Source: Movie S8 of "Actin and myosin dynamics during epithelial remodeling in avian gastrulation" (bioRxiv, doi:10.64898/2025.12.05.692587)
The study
The authors made transgenic quail lines reporting actin and myosin and film live embryos cultured outside the egg, to see how the actomyosin cytoskeleton behaves as epithelial cells of the epiblast divide, rearrange or leave the sheet.

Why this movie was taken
It is a close-up cropped from a large-scale movie (Movie S7) of the epiblast away from the primitive streak. It follows one cell in the anterior epiblast before gastrulation (stage EGK XI to HH 1). No drug treatment is mentioned. The embryo expresses Myosin-tdTomato (myosin regulatory light chain MYL9 fused to tdTomato), which is enriched at apical cell junctions. Left: Myosin-tdTomato in magenta, with a yellow arrowhead marking the cell of interest. Right, labelled "tracking": the same myosin channel in inverted grayscale (dark is bright signal), with a yellow dot and line from manual tracking. One frame every 3 min 19 s; the printed clock (hour:min:sec) runs from 00:00:00 to 04:25:20. Scale bar 10 µm on the frames (the legend says 5 µm).

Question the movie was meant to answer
How do the apical outline and myosin signal of the marked cell, and its contacts with neighbours, behave over time before gastrulation?

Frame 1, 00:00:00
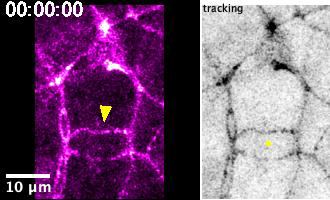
The epiblast is a one-cell-thick epithelium whose cells are joined near their apical surfaces by junctions backed with actin and myosin II. MYL9-tdTomato reports where myosin accumulates, though not directly how hard it pulls. In epithelia generally, junctional myosin tensions and shortens cell contacts, while myosin across the apical surface can shrink the whole apex. A cell can therefore exchange neighbours, round up and divide, or constrict and leave the sheet, provided its neighbours reseal the junctions around it. Before gastrulation, away from the primitive streak, the question is which of these the marked cell does.

For now the cell is still integrated in the sheet, with a small, flattened apex about 13 µm wide and 6 µm deep, much smaller than that of the rounded neighbour it borders. Myosin lines its contacts in a thin, beaded belt, clearest along the border with that neighbour and fainter on the opposite side, with little medial signal, so no strong apical contraction is evident yet. Myosin is much denser on the far side of the large neighbour and at a compact focus beyond it, possibly a strongly contracted junction or apex. The small apex could mean early constriction, a recent division or simply a small cell; one frame cannot distinguish these.

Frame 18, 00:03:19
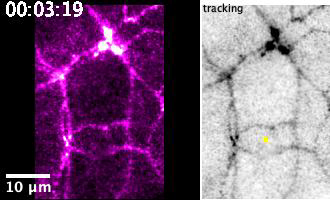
Beyond the large neighbour, a cell has probably completed cytokinesis within one interval. Diffuse myosin previously lay between two dense, facing edges, the compact focus and the neighbour's far border, about 9 µm apart. These have now converged into three intense MYL9 patches around one vertex, spanning about 4 µm, as expected when a contractile ring closes. A dividing epiblast cell filmed elsewhere in this study follows the same course: medial myosin rises, then dense myosin foci collapse to a point within minutes. A single constricting apex or rapid junction shortening remains possible, because the daughters are not yet clearly outlined. The large neighbour now peaks toward this vertex and is slightly narrower, as if pulled by it.

The marked cell shows no comparable contraction. Its apex remains broad and flat and its medial myosin stays low, while myosin is brighter at one lateral corner. It has shifted slightly toward the vertex along with its borders, so the movement is probably passive. One interval cannot show whether the corner signal will persist.

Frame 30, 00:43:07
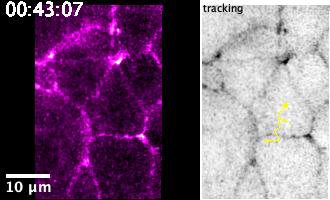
The marked cell is gaining apical area, probably by intercalating as the large neighbour divides. Its apex stays about 11-12 µm wide but deepens from roughly 6 to 17 µm. The neighbour's medial myosin first rises by about half relative to the rest of the field by 00:26:32, as in a cell entering mitosis, and myosin fades from the straight border it shares with the marked cell, leaving a stub by 00:29:51. At 00:36:29 two intense MYL9 foci appear about 14 µm apart, one at the marked cell's side corner and one just short of the older far vertex. An oblique band joins them and splits the neighbour's territory, as a cytokinetic ring would, and the marked cell's arched border meets it.

By 00:39:48 the corner focus has dispersed and the marked cell has advanced along the band. It now tapers to the remaining new focus, with a separate cell outline on either side. In chick epiblast, mitotic rounding weakens contacts and lets other cells insert between daughters (PMC7511600). The ring is not seen closing at this sampling, so simple neighbour exchange remains possible. The marked cell's medial myosin stays low.

The earlier division has left small oval cells flanking its focus by 00:09:57.

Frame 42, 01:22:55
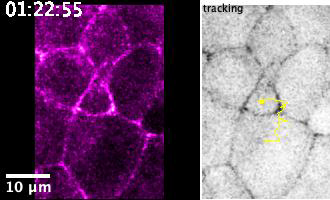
The marked cell now reverses course and constricts its apex. It stays a tall wedge, nearly 18 µm deep, until 00:56:23, with myosin concentrated at the corner vertex it shares with the neighbour below. By 01:03:01 its outline is rounded and lined by myosin on nearly every side. It then shrinks quickly to about 9 by 8 µm by 01:16:17 before slowing as a small triangle with bright corners. The continuous belt and modest medial signal suggest purse-string-like junctional contraction.

The neighbours take over the freed surface: the cell below expands toward it and rounded cells bulge in from either side, so their crowding or mitotic rounding could also be squeezing it. The brief rounding resembles entry into mitosis, but no cleavage furrow appears. The cell still has an apex, so departure is not shown.

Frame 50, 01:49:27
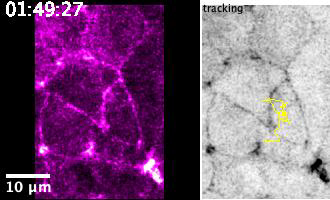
The marked cell relaxes and regains apical area instead of leaving the sheet, so its earlier constriction was reversible. Its apex stays a small triangle until about 01:32:52, then lengthens mainly after 01:36:11 into a wedge roughly 15 µm deep and 8 µm wide. Myosin fades from the border with the neighbour below, breaking the continuous belt, as that border gives way and shifts deeper. Myosin persists along one lateral border and at its lower vertex, so the remaining tension is probably polarized rather than purse-string-like.

Neighbours are remodelling too: the cell to one side spreads, and the cell below appears shallower. By 01:42:49 intense MYL9 appears just beyond the wedge's far corner, and it now forms a compact double patch. A second focus, absent one interval earlier, has appeared about 14 µm away along the far side of the cell below, joined to it by a faint line. This pairing suggests cytokinesis, though a constricting apex is possible, and contraction there could help pull the wedge open. However, lengthening is already visible at 01:39:30, before this patch, and blur around 01:36:11 obscures the border changes.

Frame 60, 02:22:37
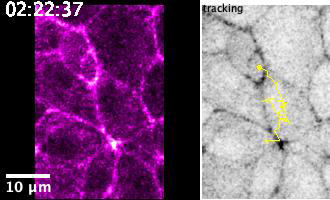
The marked cell has lost the surface it regained and now keeps only a small, myosin-rich apex. At 01:52:46 its border with the cell beneath already runs across the wedge as a line about 7-8 µm long. By 01:56:05 this border has shortened to an intense MYL9 bar about 5 µm long, leaving a narrow upper oval, which the track follows, and a darker cell beneath. The bar is therefore most simply an existing contact that contracted as it gathered myosin. Division cannot be excluded, but the marked cell neither rounds up nor shows an ingressing ring.

The oval measures roughly 6 by 9 µm until 02:06:02. The bar then shortens further, collapsing by 02:15:59 toward a vertex, and the apex is now about 4 by 7 µm with medial as well as junctional myosin, consistent with renewed constriction. The darker cell beneath expands in parallel and takes over surface below the bar, so it could also be pushing in as the marked cell retreats. The track shifts about 12 µm, but the bright vertex beyond moves about 10 µm in the same general direction, so shared tissue movement probably accounts for much of it.

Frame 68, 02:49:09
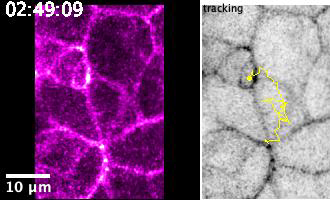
The marked cell constricts until its apex is almost closed, then holds a small opening without leaving the sheet. From 02:25:56 its outline narrows, and by 02:32:34 myosin has condensed into an intense rod along its border with the large rounded neighbour, with almost no resolvable apex. A hook of myosin then curls around its lower end, and by 02:45:50 a small ring reappears, now about 4 by 5 µm. Myosin remains strongest on the large neighbour's side, suggesting polarized tension rather than an even purse-string, though that shared border may contain myosin from both cells. The brief near-closure could also partly reflect focal drift or squeezing, as the large neighbour has become rounder. The adjoining small cell with raised medial myosin now wraps around the marked apex.

The compact myosin focus farther down opens into a beaded, curved junction over the same period, so contraction there is probably relaxing into an extended cell contact rather than closing an apex.

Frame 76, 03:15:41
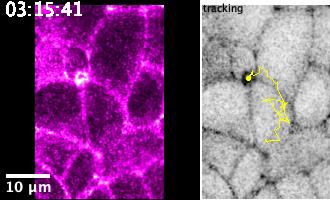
The marked cell closes its apex briefly, reopens it, and ends with myosin spread around the whole rim. Its small ring stays resolvable, about 5 µm across, until 02:55:47, with myosin strongest along the large neighbour's border. The opening shrinks by 02:59:06 and is lost by 03:02:25, while the one-sided rod shortens and breaks into patches. At 03:09:03 these gather into a compact, solid MYL9 focus of about 4 by 3 µm with no opening. It is not yet final, because by 03:12:22 the focus opens into a crescent, and it now resolves as a ring about 3 µm across. Myosin on every side is more like a purse-string than the earlier one-sided tension. The cell still has a minute apex, so departure is not shown.

The ring caps the straight junction between the two larger cells below, which probably occupy the freed surface together with the small oval cell above. To one side, another cell becomes rounded and myosin-lined, possibly entering mitosis. Beneath it, a further cell's medial myosin rises from about 0.7 to 1.2 times the field average between 02:55:47 and 03:02:25 and stays high, as its outline blurs. The lower beaded junction condenses its myosin again around 03:05:44 before dispersing.

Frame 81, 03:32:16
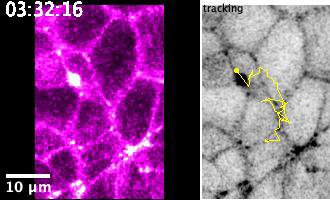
The marked cell closes its apex almost completely, and its purse-string condenses into one MYL9-rich focus. The 3 µm ring loses its resolvable opening by 03:19:00. It stays an intense, solid patch through every later frame, elongating to about 3 by 4-5 µm, with a strand reaching a vertex beyond the small oval cell at 03:28:57. Unlike the one-frame closure at 03:09:03, this one holds for at least 13 minutes, consistent with late apical constriction before ingression or extrusion. A tiny apex could still be hidden, though, and the cell body is not visible. The track's jump across the patch reflects uncertain tracking rather than movement.

The neighbours keep remodelling: the straight junction below the focus fades, and a gap with diffuse myosin opens between them. Separately, a bar under the rounded cell at 03:25:38 becomes an oblique cable by 03:28:57, then begins to fragment. Its thickest stretch, about 14 µm, crosses the cell whose medial myosin had been raised since about 03:02:25, so it is probably a cytokinetic furrow in that cell. The thinner ends continue along other contacts, so a brief multicellular contraction, or neighbours' junctions strained by the furrow, is also possible. The rounded cell lengthens toward the cable without a furrow of its own, as if pulled.

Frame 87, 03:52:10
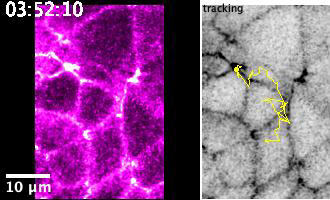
The marked cell's apex remains closed or nearly so, while its solid myosin focus reorganizes into a vertex linking neighbouring junctions. By 03:35:35 the patch opens into a crescent, then an oblique beaded strip without a clear lumen. It condenses again from 03:45:32, and arms now run along a separate oval cell on one side and over the two cells below. Neighbours probably meet where the apex closed, as expected if the cell is ingressing or has left. A hidden apex remains possible, because its body is not visible.

The large neighbour broadens from about 10 to 13 µm, and the small oval cell above the mark loses its resolvable outline, so surface is being redistributed locally.

Farther down, the oblique cable collapses to one vertex by 03:38:54, as a closing cytokinetic ring would, with cell outlines on either side; its myosin then spreads along the adjoining contacts. Nearby, a 3 µm ring of myosin puncta becomes two parallel lines, then one long junction, suggesting a tiny apex closing or neighbours zippering together.

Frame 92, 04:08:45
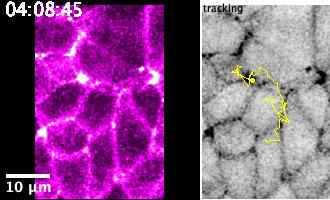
The marked cell's apex stays closed, or too small to resolve, while its myosin remains concentrated at the closure site. By 03:55:29 the bright arms along the small oval cell fade and the focus becomes a compact, solid patch, still about 3 µm across with no lumen. Its persistence as other junctional foci come and go suggests late constriction or a remnant of closure. Whether the cell body has ingressed is still unseen.

The neighbours take over the surface around it. A faint border under the large cell crosses obliquely at 03:58:48 and is gone by 04:02:07, when that cell's curved edge reaches the focus. The focus moves about 4 µm, partly with its neighbours.

Across the large cell, a steep junction swings into an oblique beaded cable by 04:02:07. It splits into strands, then condenses into an intense crescent at its far end, probably another local contraction or small closing apex. Farther down, one cell becomes rounded and myosin-lined, possibly entering mitosis, without a furrow.

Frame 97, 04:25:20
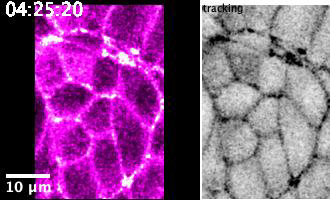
The marked cell's closure focus disperses into ordinary neighbour contacts, fitting a cell that has given up its apical surface. At 04:12:04 the solid focus joins a bright arc along the large cell, then shrinks by 04:15:23, the last frame with a tracking mark. From 04:18:42 beaded junctions occupy that region, ending as a short contact between neighbours with no small apex resolvable. Ingression or extrusion is therefore likely after repeated, partly reversible constriction, but the body's departure remains unseen, and losing the track is not proof.

The large neighbour is abruptly partitioned: by 04:18:42 a dense MYL9 bar more than 12 µm long crosses its territory, with separate apices on either side. Cytokinesis is the likeliest cause, because the cell's medial myosin was already over a third higher, relative to the field, than at 03:55:29. The bar reaches the existing far focus and no ring is seen ingressing, so a contracting multicellular cable is not excluded. It fragments into patches by 04:25:20 as the new lower apex narrows. A neighbour beside it retains high medial myosin, perhaps preparing to constrict or divide.

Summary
The epiblast stays a continuous sheet while myosin II tensions and remodels cell junctions, letting cells change apical area, divide or leave. MYL9-tdTomato shows where myosin gathers, not how much force it produces. The marked cell began with a broad, flat apex, thin junctional myosin and little medial signal (00:00:00). It deepened into a wedge by 00:43:07, apparently inserting between daughters of the dividing large neighbour, then constricted to a small triangle with a nearly continuous belt (01:22:55). It widened again by 01:49:27.

From 01:52:46 its border with the cell beneath shortened into a bright bar, leaving a small, myosin-rich apex. This narrowed to near closure at 02:32:34, and by 02:49:09 was a small ring with myosin strongest toward the large neighbour. It closed to a solid focus at 03:09:03, reopened as a 3 µm ring by 03:15:41, and closed again by 03:19:00 without a clear opening returning. The focus changed shape, then dispersed into neighbour contacts after 04:15:23. Neighbours occupied the freed surface, and several of them showed division-like myosin bars.

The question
The movie answers this partly. The apex fluctuated over hours before a final closure, instead of shrinking steadily (00:00:00, 01:22:55, 01:49:27, 03:09:03, 03:32:16). Myosin changed from a thin belt to corner and one-sided enrichment, then a ring and a solid focus. Contacts were repeatedly lost and remade, and by 04:25:20 neighbours met where the focus had been. Leaving the sheet is therefore likely. The authors' legend calls this an early ingression, and isolated cells are known to ingress from chick epiblast well before gastrulation (PMC4029171).

The cell body is never seen, so departure and its direction are not shown here. Identity is least certain around 01:52:46 to 01:56:05, when the border moved quickly, and near the last tracking mark at 04:15:23. Cause also remains open, because neighbour crowding, division or pulling could contribute.

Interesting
1. The apex constricted and relaxed before closing for good, perhaps because early contractions lacked a ratchet that holds reduced area. Mouse epiblast cells at the primitive streak constrict in ratchet-like pulses and finish within 25-90 minutes (PMC10171865); this cell re-expanded and took hours. I am moderately confident in the fluctuations and less in the mechanism. Membrane-labelled 3D imaging with segmentation would confirm cell identity and area; adding a RhoA or ROCK reporter would test whether sustained activation precedes closure.

2. Myosin favoured the large neighbour's border from 02:32:34 to 02:59:06, before the closing ring formed. Closure may start with one-sided tension, possibly generated by both cells. The asymmetry is clear but its cellular source is not. Mosaic MYL9 labelling and laser cuts on opposite borders would test this.

3. Neighbour divisions may drive much of the reshaping. At 00:36:29, 03:28:57 and 04:18:42 a cell with raised medial myosin was crossed by foci or a bar about 14 µm long, which then collapsed or fragmented. The marked cell gained its wedge during the first. I am fairly confident these are cytokinesis, less so for the last two, where the myosin also lines other contacts. Chromatin and membrane markers would identify divisions; blocking mitosis would test whether the marked cell still fluctuates.

